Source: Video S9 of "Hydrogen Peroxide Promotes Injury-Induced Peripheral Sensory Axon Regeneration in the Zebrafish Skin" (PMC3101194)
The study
The authors injure skin cells and/or cut single touch-sensing axons with a laser in living, anaesthetised zebrafish larvae, film the axon branches in the skin, and test whether hydrogen peroxide, made by the enzyme Duox1, affects their behaviour.

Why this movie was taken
It tests in which cells Duox1 matters. Cells from a sensory-neuron GFP donor (isl1:GFP on the title card) injected with duox1 morpholino were transplanted into a wild-type krt4:RFP host, so GFP-labelled Rohon-Beard neurons lack Duox1 while RFP-labelled keratinocytes are wild type. At least three keratinocytes were ablated and a nearby GFP axon in the upper trunk was cut. The image frame seen is greyscale, presumably GFP; red lines labelled "Trajectories" are drawn tracings of axon tip positions, not RFP. The movie opens with a title card. Confocal projections, stacks every 30 min for 12 h (78-90 h post-fertilization); the file has only 14 frames, few distinct, so spacing is uncertain. No scale bar seen.

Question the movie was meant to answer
How do the branches of a Duox1-deficient axon behave after it is cut near ablated wild-type keratinocytes?

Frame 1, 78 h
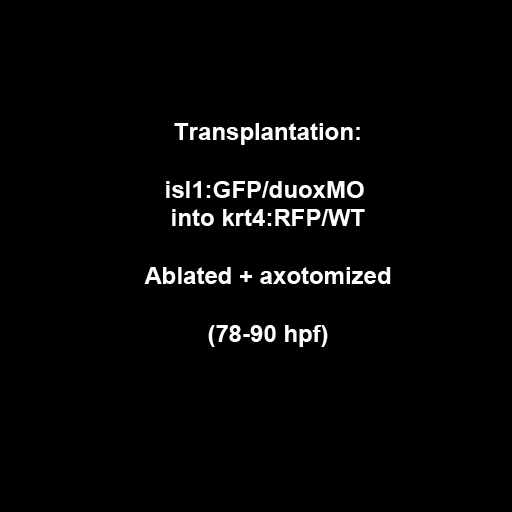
Rohon-Beard neurons are the larva's first touch sensors: their cell bodies sit in the dorsal spinal cord, and their peripheral axons branch freely between the two keratinocyte layers of the larval skin. By this age the arbors are largely established and regrow poorly. In the related trigeminal touch neurons, axons cut at 78 h usually restart growth but avoid the skin they formerly occupied, reclaiming almost none of it in 12 h; local inhibitory factors left in that territory, read through a Nogo receptor/RhoA pathway, explain this better than competition from neighbours does [PMC2805760]. Keratinocytes are both the axons' substrate and a likely source of damage signals. Duox1, a membrane NADPH oxidase activated by calcium, releases hydrogen peroxide outside the cell, and in wounded tail fins it builds a peroxide gradient from the epithelium.

This chimera separates the possible sources. The neurons carry duox1 morpholino, so their Duox1 should be reduced, while the host keratinocytes can still make peroxide. If the cut axon grows vigorously near the killed keratinocytes, Duox1 in the neuron is dispensable and skin-derived peroxide probably suffices; if it stays quiet, the neuron may need its own enzyme.

The frame is only a title card confirming the transplant, the combined ablation and axotomy, and the 78-90 hpf window. It shows no cells, so the axon's state after injury remains unknown.

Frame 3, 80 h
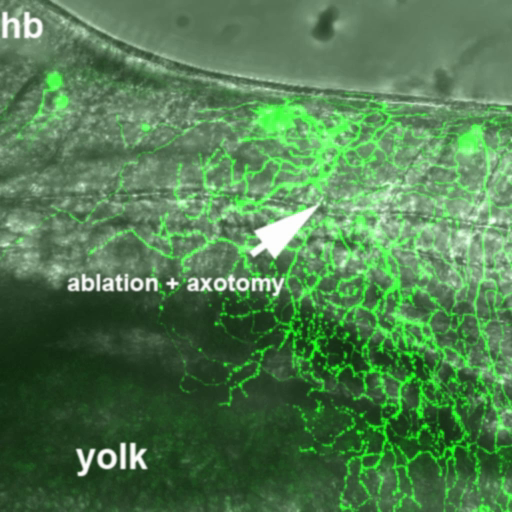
The Duox1-depleted neurons have built extensive skin arbors by this stage, so losing the enzyme has not prevented outgrowth or branching. Donor-derived GFP cell bodies, probably small clusters, lie along the dorsal trunk, and their peripheral axons spread down the flank toward the yolk. The marked injury site sits where thick proximal branches converge below one cluster; little continuous axon crosses to the arbor beneath. That gap suggests the cut has separated distal branches from their cell body, though this could be an overview taken before the injury, since no earlier image shows the axon intact.

Many ventral branches look beaded. In cut Rohon-Beard axons, the detached part normally undergoes Wallerian degeneration, breaking up after a lag of hours. The beads may be early fragments, but healthy sensory axons also carry varicosities, and neighbouring neurons overlap here. Only later clearance would settle it. With no previous view of these branches, regrowth cannot yet be judged.

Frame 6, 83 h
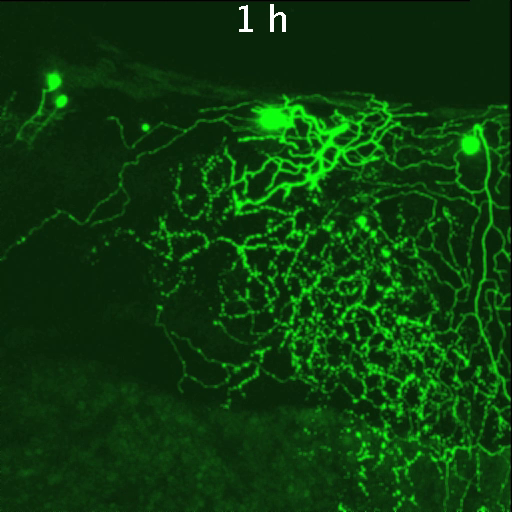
The cut-off part of the arbor is undergoing Wallerian degeneration. Branches below and rostral to the injury that were largely continuous in the overview have broken into strings of fragments, while the thick branches still joined to the cell-body cluster and the neighbouring caudal axon stay smooth. This contrast argues against general phototoxicity and resolves the earlier doubt: the axon had been severed, and much of the beading was probably early fragmentation. A few thin ventral branches remain continuous, so they are either breaking up later or belong to another neuron.

Underneath, loss of axonal NMNAT2 supply probably activates SARM1, which depletes NAD and allows calcium-dependent proteases to dismantle the cytoskeleton. Reduced neuronal Duox1 evidently does not prevent this. On the flank most debris is still in place, but over the yolk several strings present in the overview are already sparse or missing, so clearance, which in larval skin is largely done by keratinocytes [PMC8200473], has probably begun there.

The proximal stump has not crossed the gap. It carries short spurs at its cut end and along the thick rostral branch, clearer than in the overview; these may be the first sprouts. At 1 h on the movie's clock (about 79 h, if counted from 78 h), it is too early to judge regrowth.

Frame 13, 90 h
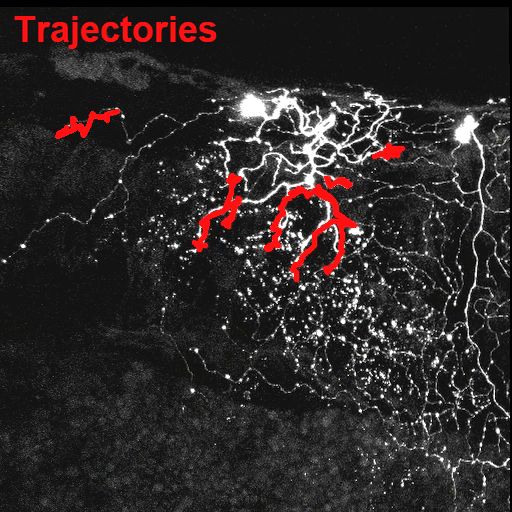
The Duox1-depleted neuron regrows into the skin it lost, starting within about two hours of the movie's clock. At 2 h three sprouts stand out: one from the cut end, one from the thick rostral branch behind it, and one at that branch's rostral tip. By 4 h the sprout from the cut end has bridged the gap; by 5 h it forks, and both daughters descend toward the yolk. At 8 h the caudal daughter meets a fine branch, probably of the caudal neighbour, and by 10 h its tip has turned rostrally, perhaps repelled. The rostral sprout turns ventrally by 7 h. Growth is uneven: the middle sprout stalls after 5 h, short caudal tips gain little after 4 h, and most of the leading advance is made by 7 h. The longest branch covers less than a third of the lost dorsoventral span. Far rostrally, an uncut branch also lengthens, with pauses and brief retractions.

The degenerating strings become scattered puncta, and GFP signal in the denervated flank falls by about two-fifths from 1 to 10 h, against a tenth in the attached arbor. Clearance is therefore partial, probably by keratinocytes, and growth did not wait for it. The thin ventral branches that stayed continuous can now be followed to the caudal neighbour.

Neuronal Duox1 therefore appears largely dispensable for this regrowth, consistent with wild-type keratinocytes supplying the peroxide. This movie measures neither peroxide nor residual Duox1, so keratinocyte Duox1 must be tested by the reverse chimera.

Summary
Rohon-Beard neurons tile the larval skin with touch-sensing axons that depend on supply from dorsal cell bodies. Here the neurons were given duox1 morpholino, while the host keratinocytes were wild type. The overview (labelled 80 h, but probably near 78 h) shows extensive arbors, with the injury site where thick branches converge below one cell-body cluster. By 1 h on the movie's clock (about 79 h), the cut-off branches had broken into strings of fragments, whereas the stump and the neighbouring caudal axon stayed smooth, as expected for Wallerian degeneration. Sprouts were clear by 2 h; the one from the cut end bridged the gap by 4 h and forked by 5 h, and most of its advance was made by 7 h. Debris dimmed into scattered puncta but was not gone by the end. Keratinocyte-derived peroxide probably made the skin permissive for this growth, but no peroxide was measured. Regrowth was partial: the longest branch covered less than a third of the lost dorsoventral span.

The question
The Duox1-deficient axon regrew into its former territory. Branches from the cut end descended and forked in skin that held only a gap and fragments at 1 h, and a rostral branch of the same arbor advanced and turned ventrally. A middle sprout stalled after 5 h, and short caudal tips made little net progress. In the same study's film of a fin axon cut without a skin wound, the stump stayed almost static for 11 h, and trigeminal axons cut at 78 h avoid their former skin [PMC2805760], so this growth is unusual for the age. The movie answers clearly how this axon behaved, but only partly where Duox1 acts. Residual neuronal Duox1 is possible, this is one animal, and the comparison film is of fin, not trunk. Trunk axotomy without ablation and the reverse chimera, with Duox1-deficient keratinocytes, are needed to attribute the growth to skin peroxide.

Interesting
1. A far rostral branch, still attached and well away from the cut, lengthened by 10 h with brief retractions. Injury may mobilise the whole arbor, but many tips also advance in the study's uninjured-fin film, so ordinary growth at this age may suffice. Confidence is high for the movement and low for the cause. Tracking the same branches before injury and in uncut chimeras would separate these.

2. Many puncta remain at the end, yet the axon grew among them. Debris was gone by about 6 h in the cut-fin film, and within 3 h in trigeminal axons [PMC2805760]. The large arbor, loss of some keratinocytes or the neuron's missing Duox1 could slow clearance, or the puncta may already sit inside keratinocytes. Confidence is high for persistence and low for cause and location. Imaging keratinocyte phagosomes, with wild-type donor neurons as control, would decide.

3. A thin ventral axon survived inside the degenerating field and runs continuously back to the caudal neighbour. Territories therefore overlapped before the cut; the neighbour's fine branches there were mostly present by 2 h, so clearing debris unmasked them, and no clear invasion was seen. The regrowing caudal daughter turned after meeting one of them, perhaps by repulsion. Confidence is high for overlap, low for repulsion. Labelling the two neurons differently, then cutting each, would test both.

